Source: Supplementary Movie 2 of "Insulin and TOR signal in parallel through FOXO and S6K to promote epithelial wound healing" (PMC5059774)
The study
The authors use a laser to destroy one or a few cells in the epidermis of living, anaesthetised early third-instar Drosophila larvae, film what follows, and test what insulin and TOR signalling do in it.

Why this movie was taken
It is part of the basic description of single-cell wounds in larvae with no change to insulin or TOR signalling. Three panels side by side. A: dorsal epidermis expressing Src-GFP (green, cell membranes) and DsRed2-Nuc (red, nuclei), driven by e22c-Gal4. B: a larva with DE-Cadherin-GFP (green, adherens junctions) and Sqh-mCherry (red, myosin II regulatory light chain), both under their own promoters. C: the red channel of B alone. The paper notes that bright red puncta appear with all its mCherry constructs. Each frame is a confocal projection of 57 planes, 0.28 µm apart. Printed clocks give minutes relative to wounding: A starts at -2 min and ends at 130 min; B and C start at -3 min and are black in the last frame. Scale bars 20 µm.

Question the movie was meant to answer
After one epidermal cell is destroyed, what happens to the wounded area, and how do the membranes, junctions and myosin of the surrounding cells behave over time?

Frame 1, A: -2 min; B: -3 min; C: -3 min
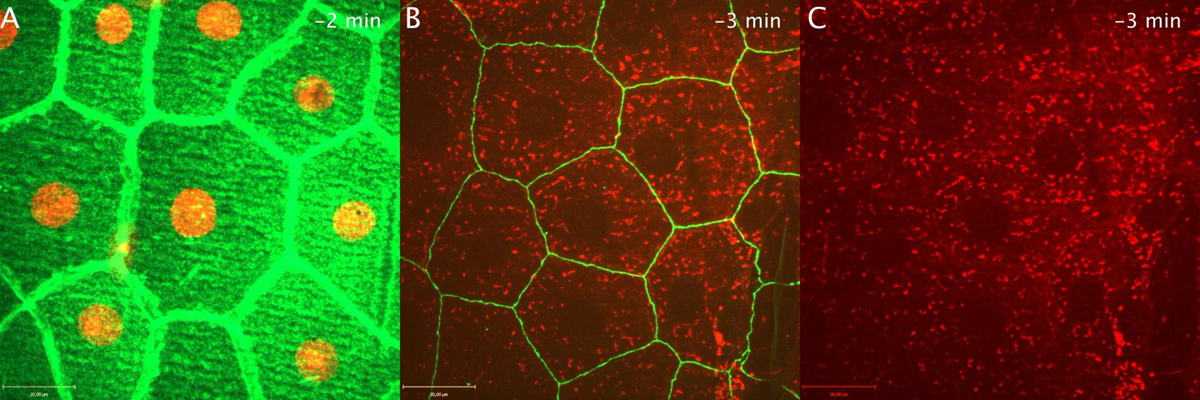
The larval epidermis is a single sheet of large, flat polygonal cells that secrete the cuticle on their apical side and seal the body against the outside. From other work, these cells are polyploid and do not divide during larval life, so a lost cell has to be covered by its neighbours changing shape, moving or fusing. The laser will remove one cell and test how the survivors' membranes, junctions and myosin II respond.

Before wounding, the sheet is intact and at rest. In the Src-GFP larva, each fully visible cell holds one round DsRed2-labelled nucleus, and membranes meet without gaps. The borders are broad bands, probably because the projection stacks sloping or overlapping lateral membranes, while the fine striations across each cell are probably folds of the apical surface. In the other larva, DE-Cadherin forms thin, continuous and mostly straight adherens junctions around the cells, meeting largely at three-way vertices; a few junctions at one edge are more crooked.

Sqh-mCherry is diffuse in the cytoplasm and dimmer over nuclei, with no cable along any junction, so no contractile ring is yet assembled. Its bright puncta occur with all the mCherry constructs and should not be read as myosin structures.

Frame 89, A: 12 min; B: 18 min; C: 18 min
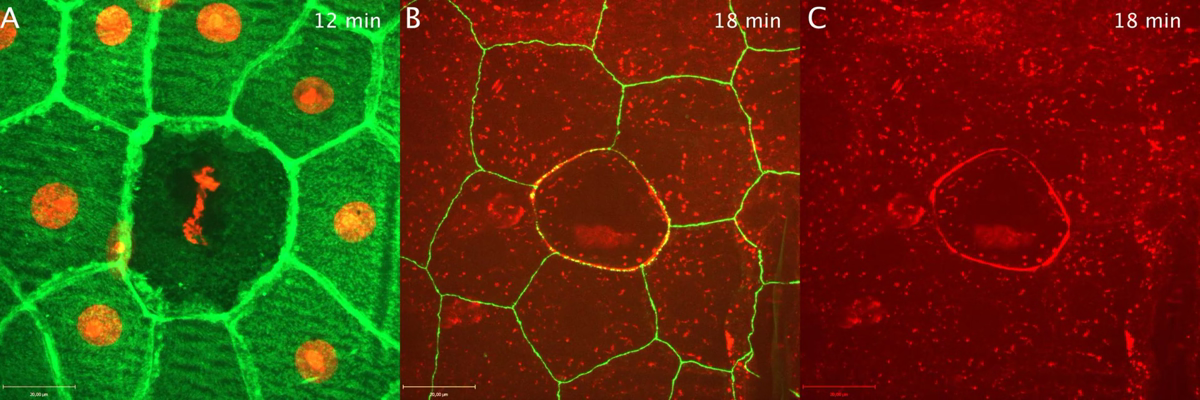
The laser kills one cell, and its neighbours turn their borders with it into a contractile wound edge. In the Src-GFP larva, a bubble pushes into the nucleus at 0 min; by 2 min the cell has lost most of its Src-GFP and its nucleus is a collapsed strand, suggesting lysis. The neighbours keep their nuclei and mutual contacts, and by 12 min their edge membranes are ruffled, with broad, uneven extensions into the wound, probably early lamellipodia.

In the other larva, the killed cell loses its Sqh-mCherry at once. Its DE-Cadherin outline first widens by about 6% up to 6 min, as expected if the neighbours recoil when the cell's own tension is lost, and then shrinks by about 10% by 18 min. Myosin appears along parts of the edge at 6 min, covers most of it by 9 min and forms a nearly continuous ring by 12 min that keeps brightening. DE-Cadherin persists there but becomes beaded, and the polygon rounds up. The ring probably forms in the neighbours, linked through their junctions.

A Sqh-mCherry-positive body reaches the wound edge at 9 min, lies round in the wound at 12 min and is spread by 18 min, when similar bodies lie under two neighbours; these are probably haemocytes.

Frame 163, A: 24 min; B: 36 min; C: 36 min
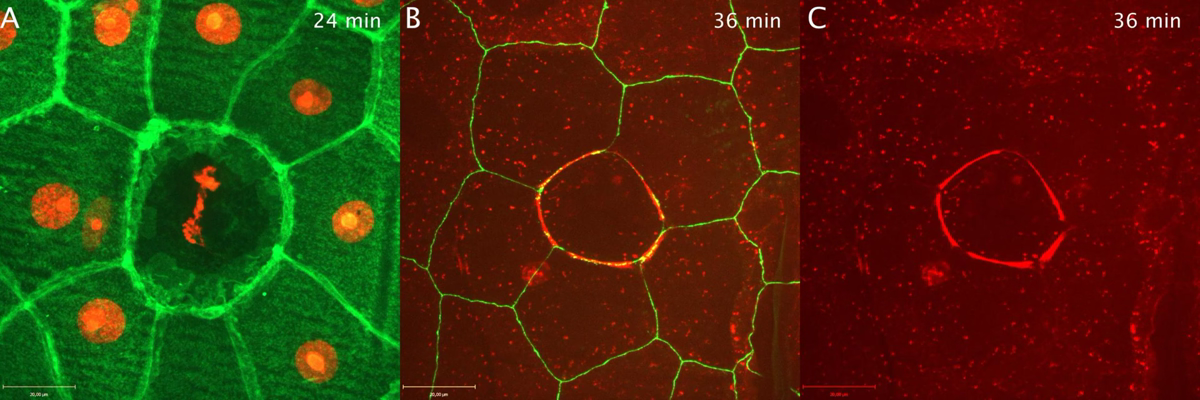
The neighbours now begin covering the gap in two ways: crawling forward and pulling on the edge. In the Src-GFP larva, the patchy extensions become a nearly continuous lamellipodial fringe, mostly between 18 and 22 min. Thin, ruffled sheets reach several micrometres past the bright border, while that border rounds up but moves little. The dead nucleus stays put, so the sheets are probably spreading over or beneath the remains rather than dragging them inward.

In the other larva, Sqh-mCherry thickens and brightens along the edge, and the DE-Cadherin outline loses about another 14% of its area, so contraction has begun but is slow. By 36 min the ring resolves into arcs with thin spots or breaks near the vertices where neighbours meet. This supports each neighbour assembling its own cable, coupled to the next at junctions. Radial junctions stay attached.

The presumed haemocyte is gone from the wound by 21 min, and another lies under a radial junction from 33 min. In the Src-GFP larva, a faint oval DsRed2-positive nucleus that has lain beneath the wound border since before wounding jumps several micrometres away at 24 min; it is probably in a deeper cell.

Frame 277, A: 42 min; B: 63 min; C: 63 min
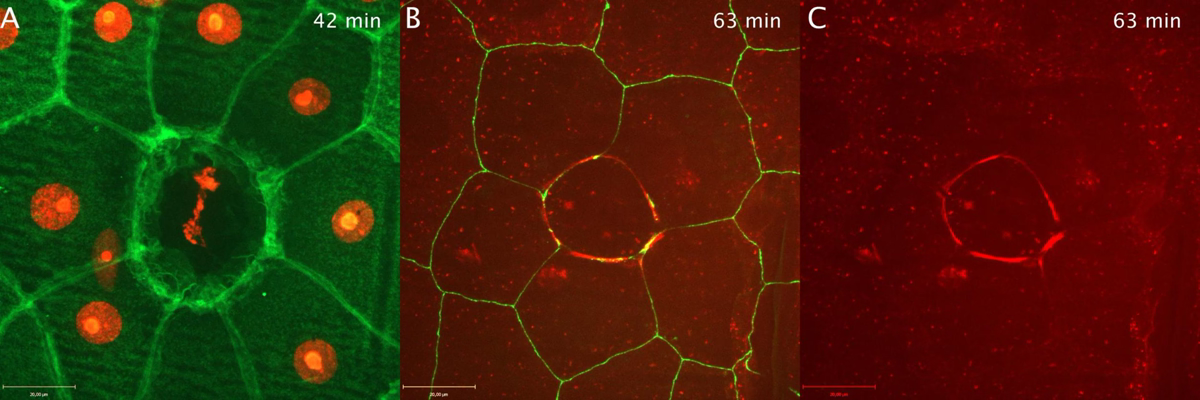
The neighbours are now pulling the wound edge itself inward, where earlier it was mainly their thin sheets that advanced. In the Src-GFP larva, the border contracts slowly from all sides, by roughly a quarter of its area, and radial contacts lengthen without detaching. The border closes up on the lamellipodial fringe, while the bare centre shrinks less. The edge becomes broader and frayed, with curled folds and fine processes inside it, as expected if excess membrane is gathered while lamellipodia ruffle and retract. The dead nucleus remains in place.

In the other larva, the DE-Cadherin outline shrinks steadily, by about 15%. Sqh-mCherry on the edge stays near its peak until about 50 min, then weakens by roughly a quarter, leaving separate arcs: strong along parts of some neighbours' edges and thin near several vertices. Diffuse mCherry rises and falls instead of fading smoothly, so it gives no clean measure of bleaching, but the unevenness suggests that neighbours regulate their cable segments separately.

Two or three Sqh-mCherry bodies under the neighbours shift by several micrometres between time points while the junctions stay still. They are probably haemocytes, which in larvae reach wounds from the circulation (PMC8728012).

The oval DsRed2 nucleus shifts back by 26 min and then drifts only a couple of micrometres.

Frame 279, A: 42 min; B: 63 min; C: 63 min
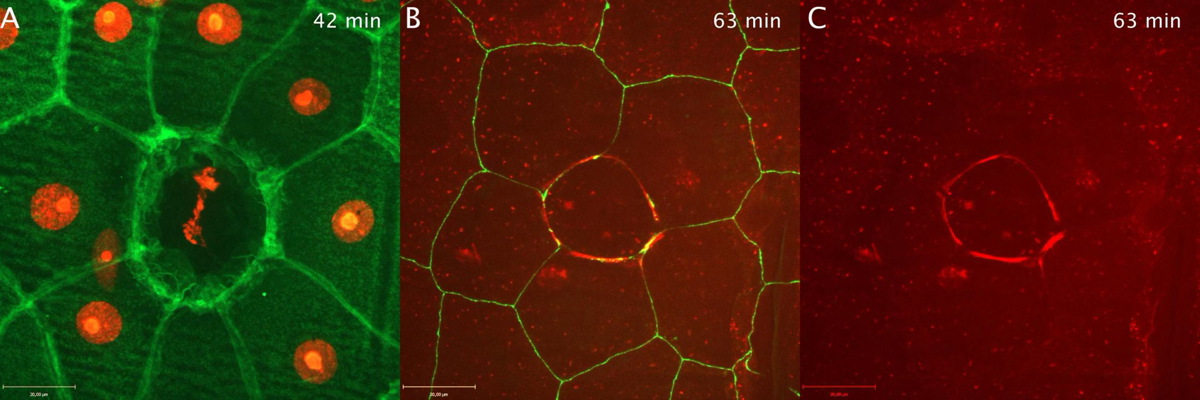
The system did not visibly change: both clocks still read 42 and 63 min, so this is the same moment and says nothing about whether closure has paused.

The held view does refine how the neighbours divide the wound edge. DE-Cadherin is concentrated at several of the vertices where two neighbours meet the wound, and is broken into short pieces between them, while Sqh-mCherry fills much of the edge between. That fits cable segments within single cells, anchored to each other through cadherin at the vertices. A strong arc runs along most of one neighbour's edge and thins toward a vertex. At another vertex, Sqh-mCherry extends a short way along the radial junction, so tension may be passed to that contact too, though a still frame cannot show force.

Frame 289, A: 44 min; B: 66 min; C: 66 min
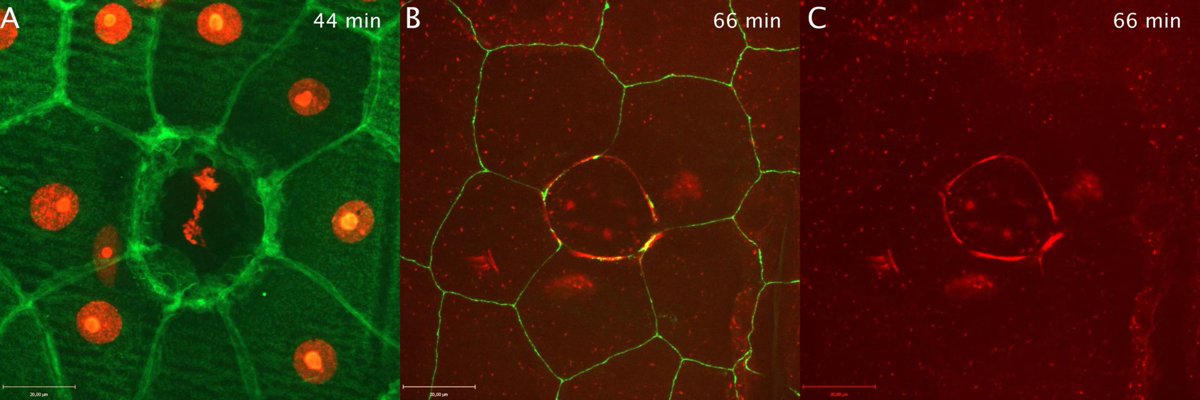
The neighbours hold the wound edge under much the same arrangement, with little closure over these 2 to 3 minutes. In the Src-GFP larva, the ruffled fringe makes only small local rearrangements around a bare centre of nearly unchanged size, and the radial contacts stay attached. In the other larva, the DE-Cadherin outline barely moves, and the Sqh-mCherry arcs keep their positions, including the break at one vertex and the short spur along a radial junction. Because these features last, they look like stable parts of each neighbour's cable rather than momentary flicker.

The three Sqh-mCherry bodies under the neighbours look brighter together while diffuse mCherry drops, which is more likely a change in imaged depth or haze than myosin recruitment; they were as bright at 57 min. They also shift by 2 to 6 µm while the junctions stay still, so they lie beneath the sheet and are probably haemocytes. The soft spots inside the wound have been there since about 50 min and hold their places; whether they are debris or contents of the spreading sheets is unclear.

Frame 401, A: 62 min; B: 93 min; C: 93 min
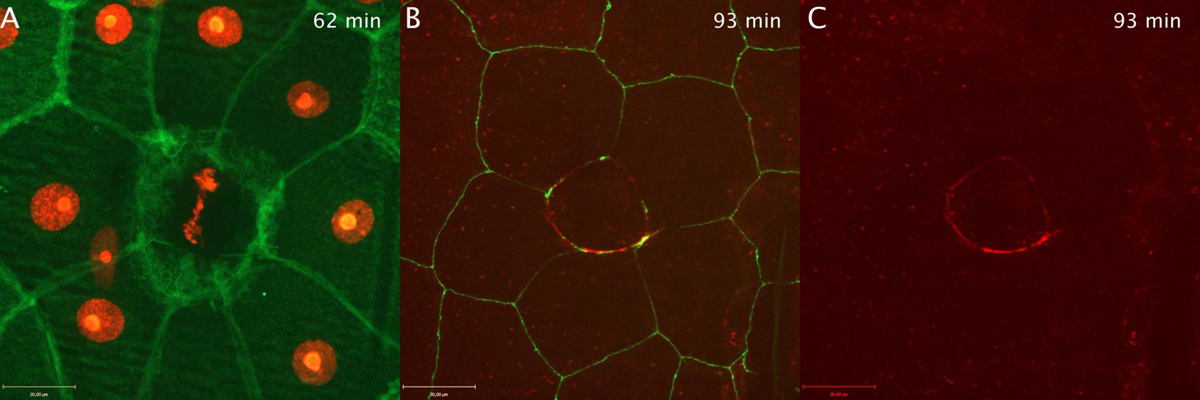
The neighbours go on covering the gap with sheets while their cadherin-marked edge keeps closing at a slow, steady pace. In the Src-GFP larva, the compact border loosens into a broad, uneven lamellar mesh that advances mostly from one side and one end, so the bare centre narrows toward the dead nucleus. Radial contacts hold, suggesting that the cells extend and thin without letting go of each other.

In the other larva, the DE-Cadherin outline loses about a fifth of its area, close to 5 µm² per minute as before, and cadherin remains mainly as clumps near vertices. One vertex slides about 5 µm along the wound edge, so the radial junction between its two neighbours lengthens into the wound, as if they were zipping together. Sqh-mCherry fades along most of the edge but lasts in one long arc and at the neighbouring vertex with its radial spur. Diffuse mCherry also dims, so bleaching contributes, but the unequal loss suggests cable segments are weakening at different rates.

Between 69 and 72 min all three Sqh-mCherry bodies jump 14 to 24 µm the same way while the junctions stay still, and they are gone by 75. The shared jump suggests that these presumed haemocytes are carried by tissue or haemolymph moving beneath the sheet, rather than each crawling.

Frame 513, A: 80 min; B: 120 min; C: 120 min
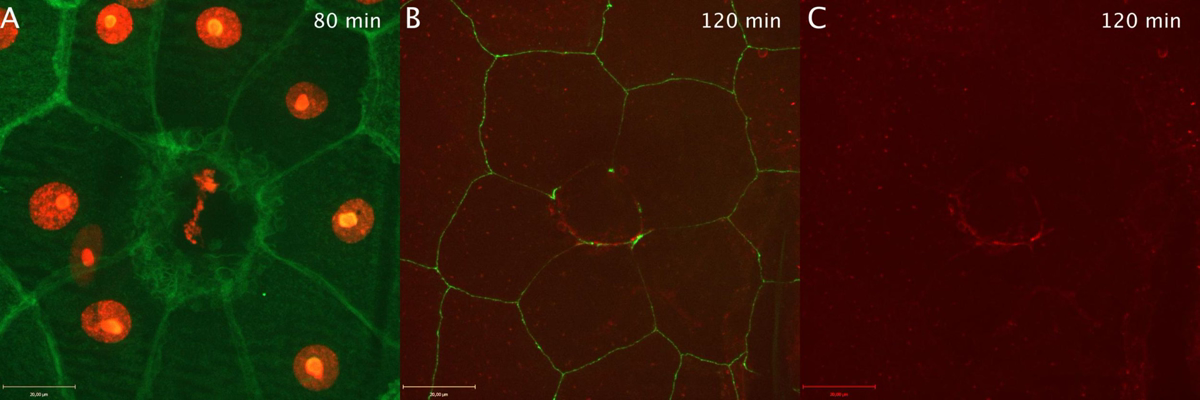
The neighbours keep advancing over the wound while their shared actomyosin edge comes apart before closure is complete. In the Src-GFP larva, the lamellar mesh grows finer and more frayed, and the bare centre shrinks by about another third around the stationary dead nucleus. Radial contacts hold.

In the other larva, the DE-Cadherin outline loses about a quarter of its area, as fast as before, with most of the edge moving in by 2 to 4 µm. Meanwhile myosin on the edge falls by about half. From about 100 min the Sqh-mCherry arc in one neighbour broadens and then splits into loops, small rings about 3 µm across sit beside the edge, and by 120 min the long arc is also thin and frayed. DE-Cadherin now remains mainly as clumps near vertices. The changed shape suggests real cable disassembly or loosening, beyond bleaching, perhaps as that cell's edge ruffles. The edge therefore keeps its pace although visible myosin declines.

Two Sqh-mCherry-rich bodies appear at 111 min, one beside the wound, and both are gone by 120; they are probably passing haemocytes.

The oval nucleus jumps back and forth while drifting a few micrometres away, perhaps because deeper tissue, such as muscle, twitches beneath the epidermis.

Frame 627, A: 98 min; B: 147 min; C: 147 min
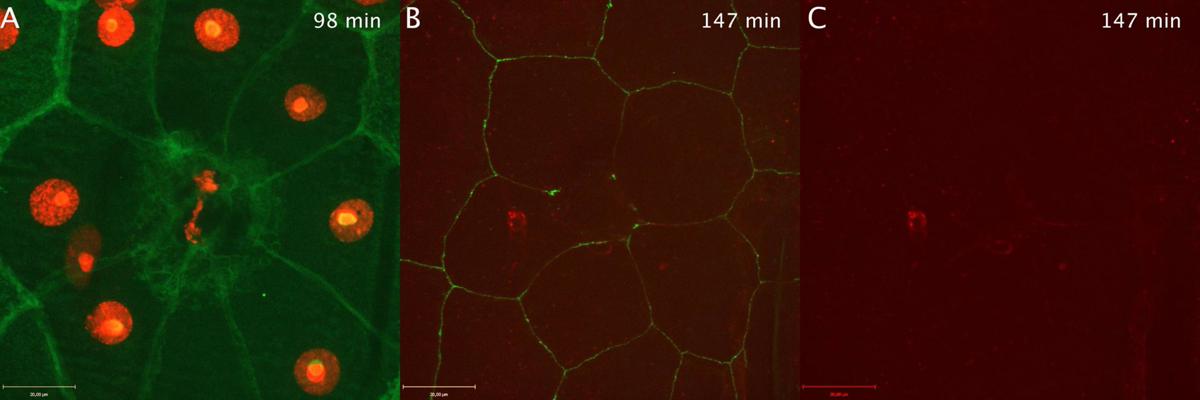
The neighbours now cover most of the remaining gap with sheets, while the myosin cable at their edge all but disappears. In the Src-GFP larva, the bare area roughly halves as the lamellar mesh closes around the dead nucleus and reaches its ends, leaving only small bare pockets beside it. A ring-like Src-GFP body about 3 µm across lies next to the nucleus until about 92 min and is gone by 98, possibly pinched-off membrane. The nucleus stays in place and radial contacts hold, so late closure here looks like spreading rather than a tightening ring.

In the other larva, Sqh-mCherry shrinks to one arc by 129 min and to faint fragments by 147. Bleaching may contribute, but the uneven, fragmenting loss again suggests disassembly. DE-Cadherin clumps persist near the vertices, which move inward by only a few micrometres. One radial junction now runs smoothly into a cadherin line along a neighbour's former wound edge, while the adjoining neighbour's own edge loses its cadherin. This may be a new contact between cells meeting across the wound, though no membrane marker confirms this.

A Sqh-mCherry-rich body within a neighbour's outline at 147 min is probably another haemocyte beneath the sheet.

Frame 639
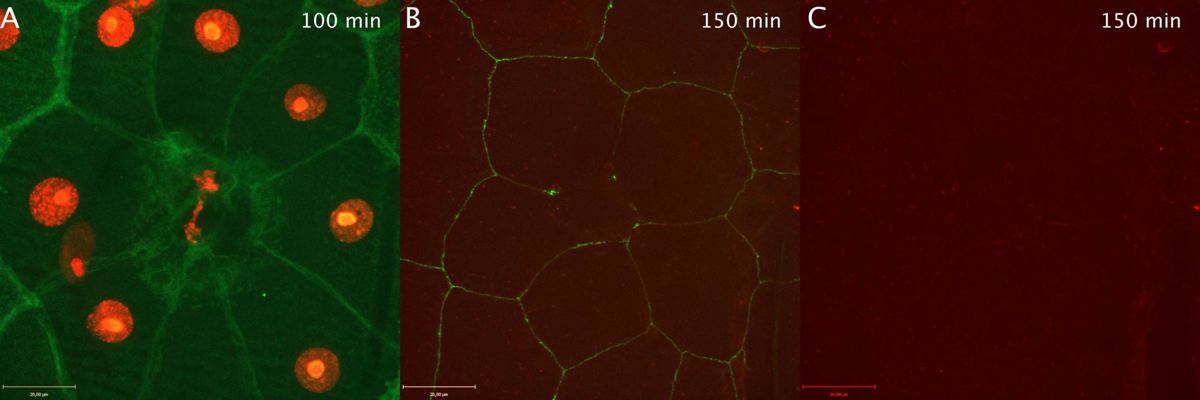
The wounded sheet barely changes over these 2 to 3 minutes, so the last stage of covering is slow. In the Src-GFP larva, the lamellar mesh regroups locally into strands and small loops, as expected of sheets that keep ruffling, but the bare pocket beside the dead nucleus stays about the same size and radial contacts hold. In the other larva, the DE-Cadherin clumps keep their positions at three vertices, although only faint traces of Sqh-mCherry remain near the former edge. The junctional clumps are therefore outlasting the visible cable.

The Sqh-mCherry-rich body inside a neighbour's outline is gone within 3 minutes while the junctions around that cell are unchanged. This fits a haemocyte passing beneath the sheet better than a structure of the neighbour itself.

The oval nucleus shifts about 2 µm and its bright core moves toward one end, while nearby epidermal nuclei stay still, again suggesting it lies in deeper tissue that moves independently of the epidermis.

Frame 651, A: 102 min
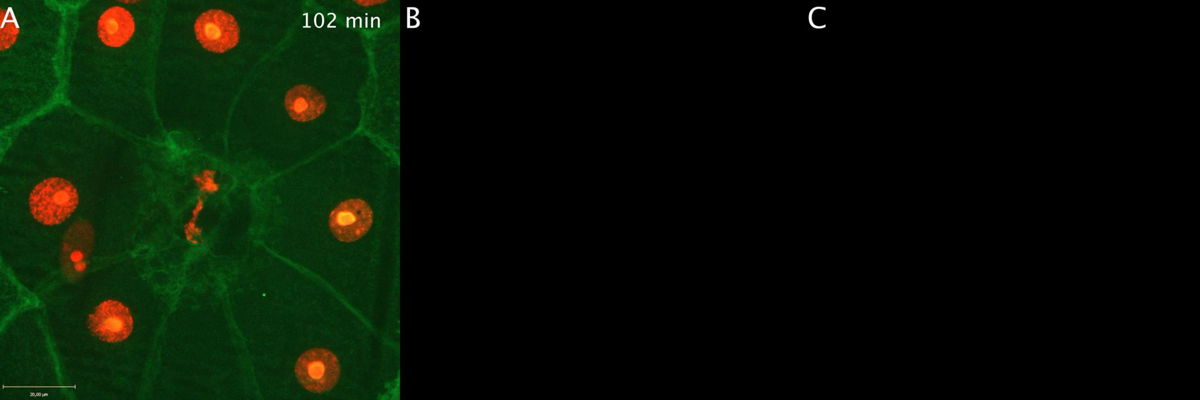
The neighbours' sheets barely advance in these 2 minutes. In the Src-GFP larva, the lamellar mesh keeps remodelling locally: a membrane fold near one radial contact is now a clearer loop, and a thin strand bordering the bare pocket fades. The pocket itself is not clearly smaller, the dead nucleus has not moved, and radial contacts hold. The sheets therefore still ruffle without clear net spreading on this timescale.

The DE-Cadherin and Sqh-mCherry recording has ended, so its blank panels do not mean those proteins were lost. At its last time point, 150 min, the cadherin-marked vertices were still well apart and almost no myosin cable remained. That larva therefore never showed a completed junctional network across the wound, and how the neighbours finally join there remains unseen.

The bright core of the oval nucleus now appears as two bodies, probably because the nucleus moved while the stack was being recorded, rather than a true split.

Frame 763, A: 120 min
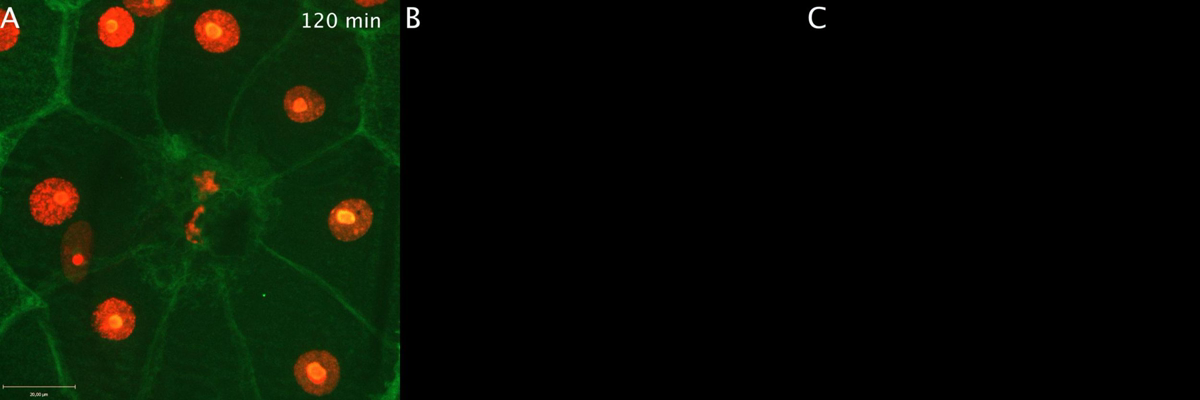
The neighbours have nearly stopped advancing, although their sheets keep ruffling. Early in these 18 minutes, up to about 112 min, Src-GFP sheet fills the hollow right beside the dead nucleus, so the total bare area falls by roughly a fifth. The larger pocket farther from the nucleus then stays about the same, and radial contacts stay attached. The neighbours' nuclei shift by about a micrometre at most, so these cells are holding a stretched shape rather than moving bodily into the gap. The pocket may be truly uncovered, or roofed by a sheet too thin to detect as the signal dims.

The dead nucleus stays in place, but the thin link between its two main pieces fades and parts, and the lower piece curls. The remains are probably breaking down slowly or being deformed by sheets moving around them; no cell is seen engulfing them.

The oval nucleus shows a single core again by 104 min, variably stretched or round afterwards, as expected if it moves during recording.

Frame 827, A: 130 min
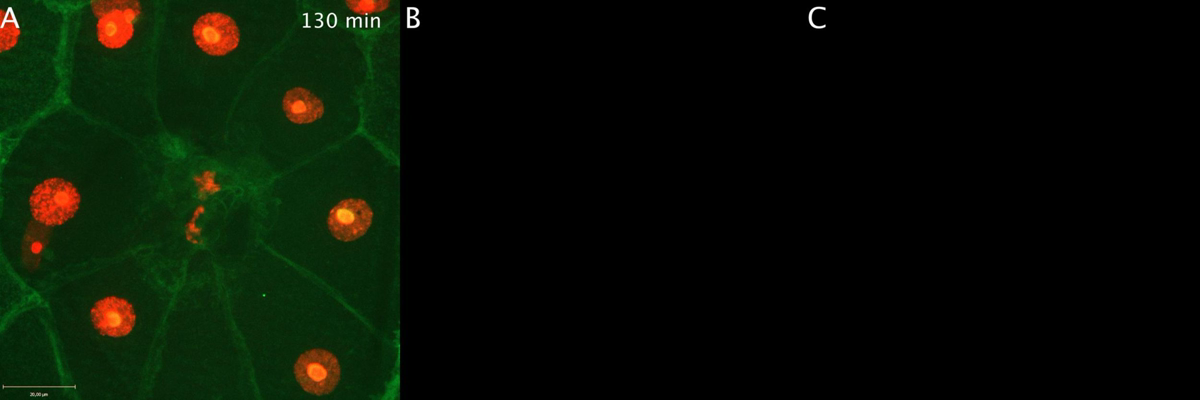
The neighbours hold the wound almost fully covered but not visibly sealed, and their sheets show no clear net advance over these last 10 minutes. The Src-GFP mesh still ruffles, forming a clearer curved strand beside the upper piece of the dead nucleus, and a faint curved sheet edge reaches into the darker pocket, whose area does not clearly shrink. Radial contacts hold, and two on one side now run inward and converge near the dead nucleus, so the neighbours there appear to be extending their shared borders. The neighbours' nuclei shift by a micrometre or so at most. No closed set of sharp new borders has replaced the mesh, so restoration of ordinary cell contacts remains unseen. The dead cell's nuclear remains persist in place, with no sign of rapid clearance.

The faint oval nucleus shifts back and forth until 126 min, then moves about 10 µm away from the wound by 130, overlapping a neighbour's nucleus without displacing it. A second nucleus near the field edge also shifts the same way. This shared movement beneath a still epidermis strengthens the deeper-tissue reading, probably contracting muscle, rather than cells migrating from the wound.

